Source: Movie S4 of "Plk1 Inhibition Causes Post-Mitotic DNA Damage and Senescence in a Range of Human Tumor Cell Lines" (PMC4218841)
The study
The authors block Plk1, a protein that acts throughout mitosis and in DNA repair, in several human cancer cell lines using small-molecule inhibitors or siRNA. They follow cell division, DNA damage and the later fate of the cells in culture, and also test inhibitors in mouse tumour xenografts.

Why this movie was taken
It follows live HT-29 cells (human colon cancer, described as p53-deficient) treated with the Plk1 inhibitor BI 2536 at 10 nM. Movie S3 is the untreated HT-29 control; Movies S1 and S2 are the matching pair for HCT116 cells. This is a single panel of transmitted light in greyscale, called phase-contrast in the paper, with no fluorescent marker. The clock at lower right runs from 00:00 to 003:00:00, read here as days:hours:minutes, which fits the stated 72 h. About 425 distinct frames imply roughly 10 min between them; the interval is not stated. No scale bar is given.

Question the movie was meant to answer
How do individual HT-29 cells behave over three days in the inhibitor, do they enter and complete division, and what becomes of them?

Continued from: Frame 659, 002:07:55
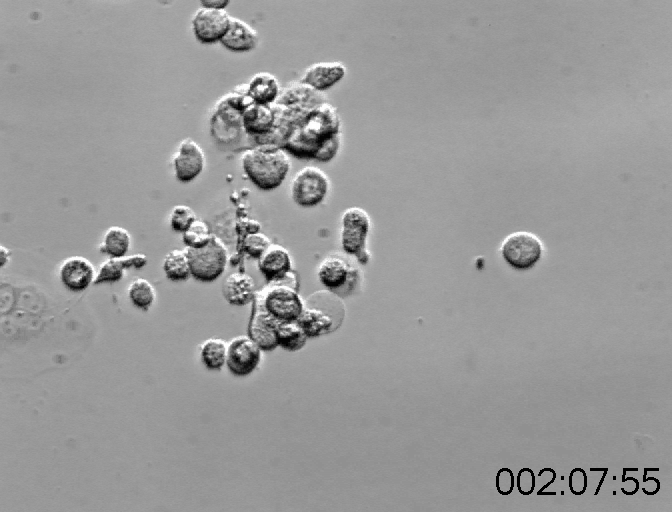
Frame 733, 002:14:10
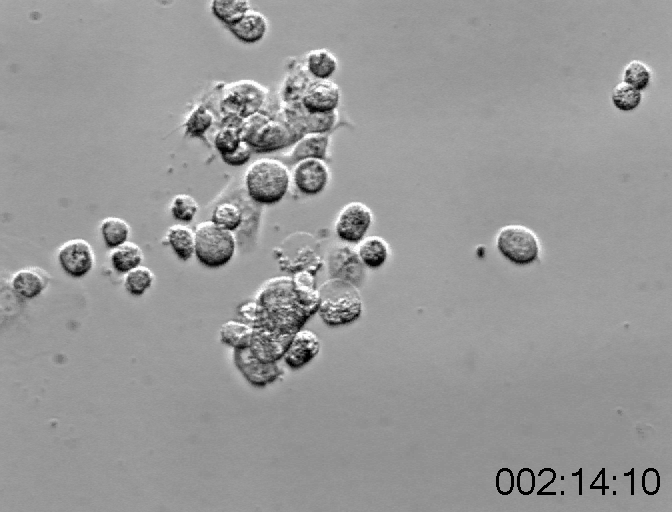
HT-29 cells now show how dying cells may progress here, from contraction to fluid swelling. The beaded string draws back by 08:55 into a refractile club, so its beads were still connected and my fragmentation reading was premature. It turns to coarse granules by 12:05, around which a clear, thin-walled bubble appears by 13:10. This fits apoptotic contraction followed by loss of membrane control, or secondary necrosis. The older bubble has granules spread across its base by 13:10, perhaps the same process at a later stage.

Survivors remain mixed. The flat cell beside the large sphere shows several nuclear outlines and spreads to an angular margin by 12:05, supporting slippage with multinucleation. Below the upper heap, a retracting cell becomes a large smooth sphere, favouring mitotic entry, while its neighbour at the heap's edge spreads to a point. A spiky, knobbly cell at the opposite edge is probably blebbing.

The tailed remnant I thought was dying has apparently rounded intact. The lower heap compacts within one smooth outline, then coarsens; engulfment or tight packing could explain this.

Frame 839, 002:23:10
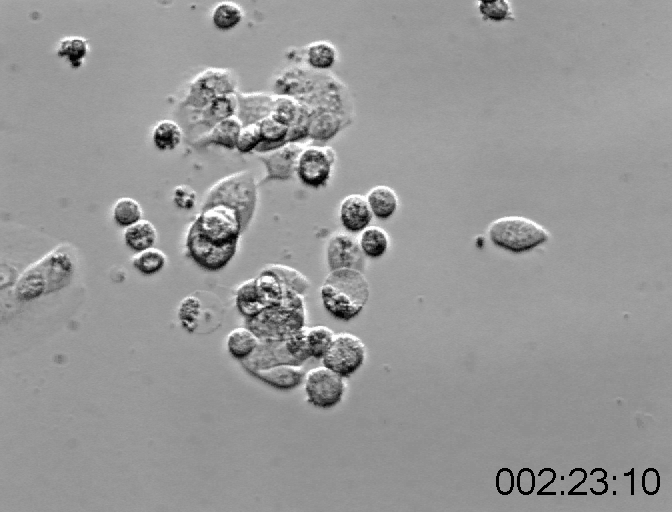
HT-29 cells that survive the long round phase are increasingly re-adhering, apparently without dividing. The isolated body grows one point by 17:15 and is tapered at both ends by 18:35, still as one outline. It began the movie two-lobed with two nuclear outlines, so it may be a binucleate cell or a fused-looking pair regaining adhesion; it cannot show slippage after a failed furrow. At the far left, an elongated body over the broad sheet shows two nuclear outlines by 23:10, and overlapping neighbours could mimic a binucleate cell. The upper heap also flattens.

The large sphere beside the flat cell apparently takes in a small refractile neighbour: the small body overlaps it by about 16:20, lies as a ring within its outline by 17:35 and is no longer distinct by 18:45, while the sphere grows about a quarter wider by 21:35. Entosis is a possible cause, since mitotic de-adhesion and rounding permit it in other epithelial cells [PMC5505699], but a stacked cell and later flattening could look similar.

Death proceeds alongside. The newer balloon leaves the lower heap by 17:15, still intact, with granules gathered to one side; the older one's contents condense into a dark clump.

The lower heap gains internal borders, then opens into partly spread cells. Two spheres below it by 21:40 are each about as large as the earlier one, favouring arrival over division.

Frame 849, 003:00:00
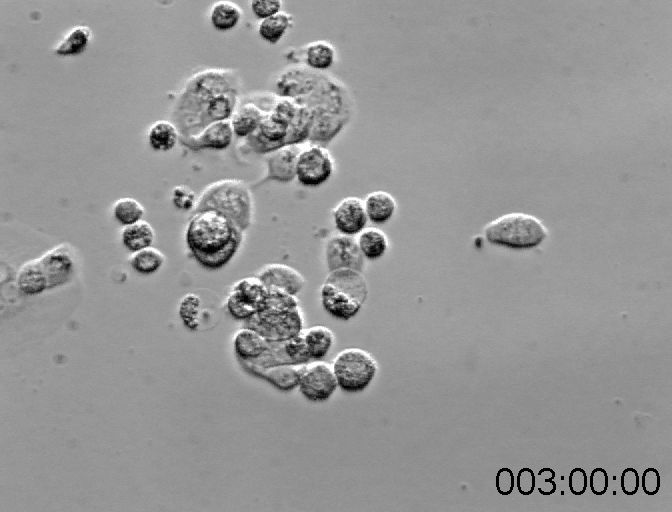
HT-29 cells end the three days with mixed fates: some round, some spread and apparently undivided, some collapsing. The flat cell between the two heaps drops its pointed end between 23:20 and 23:40 and becomes a smooth dome, while its neighbour keeps a thin tether. That looks like a contact or adhesion giving way under cortical tension rather than mitotic entry, since the cell does not become a sphere.

The isolated body blunts one end and keeps a single outline, so it has neither split nor spread fully in three days; whether it is one binucleate cell or a close pair stays open. The elongated far-left cell draws into two lobes, each with a nuclear outline, which weakens my binucleate reading and favours two neighbouring cells. Of the two large spheres below the lower heap, one shifts outward whole, again without a furrow.

Both balloons stay intact around clumped cytoplasm. Over the whole record I saw prolonged rounding, probable slippage and some death, but no convincing cytokinesis, consistent with Plk1 inhibition; drifting heaps could still have hidden divisions.

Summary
HT-29 cells start as flat, attached islands, and normally round only briefly to align and split their chromosomes. Plk1 supports spindle assembly, kinetochore attachment and cytokinesis, so blocking it should hold the checkpoint on and keep cells round.

Here cells rounded asynchronously from the first hours, and by 001:00:00 most were smooth spheres, with one group staying round for over 22 hours. Four cells lost their nuclear outlines as they rounded or soon after, around 001:03:55, 001:05:35, 001:10:50 and 001:16:50, which supports mitotic entry. Substrate adhesion weakened while cell-cell contacts often held, so chains drifted, broke and merged into heaps.

Exit without visible division came late and in few cells. The best case is a small cell of the upper chain, round from the first day, which flattened undivided by 002:03:15. Another that had spread by 001:22:00 rounded back by 002:01:05. Other cells blebbed or ballooned, one from 001:05:15 and more after 002:05:00. At 003:00:00 round, spread and collapsing cells coexisted, with smooth spheres no longer dominating.

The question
The movie answers this partly. HT-29 cells appear to enter mitosis and stay there far longer than normal (001:00:00, 001:12:20), but I saw no convincing cytokinesis in three days. Their fates then differ: some stay round, a few probably slip out undivided (002:03:15), and some probably die, as the intact balloons around clumped cytoplasm at 003:00:00 suggest.

Entry and prolonged rounding are the stronger findings, and they contrast with the untreated cells of Movie S3: there, three divisions I timed ran from rounding to cleavage in about 30 to 40 minutes, and islands spread to cover most of the field. Slippage is weaker: drifting heaps broke most cell histories and could hide divisions. Not every round cell is mitotic, since some kept nuclear outlines while round. Without chromosome or death markers, mitotic stage, ploidy and cause of death stay inferred.

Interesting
1. A flat cell between the heaps shows several nuclear outlines (002:12:05), as slipped cells might after re-forming nuclei around unsegregated chromosomes. Confidence is low: its history is hidden, a similar far-left sheet lies on a flat margin present from the start, and an isolated two-lobed body already had two nuclear outlines at clock zero. H2B and membrane reporters, with cyclin B tracking, would distinguish products of the drug from earlier binucleate cells or neighbours.

2. Damaged cells swelled into clear bubbles, one of which stayed intact for over forty hours, from 001:05:15 to 003:00:00, with cytoplasm collapsed to one side. This could be secondary necrosis, gasdermin-driven swelling or fluid-filled blebs. I am confident of the swelling and its duration, not its mechanism. Propidium iodide and annexin V imaging, with caspase inhibition or gasdermin E loss, would test it.

3. Rounded cells lost the dish before each other, so whole chains travelled. Mitotic arrest may dismantle integrin adhesions, as Cdk1-cyclin B1 does through kindlin at normal mitotic entry [PMC9106588], while sparing cadherin junctions. Confidence is moderate, as clumping or fluid flow could contribute. Imaging paxillin and E-cadherin, with calcium chelation and another mitotic blocker, would test this.

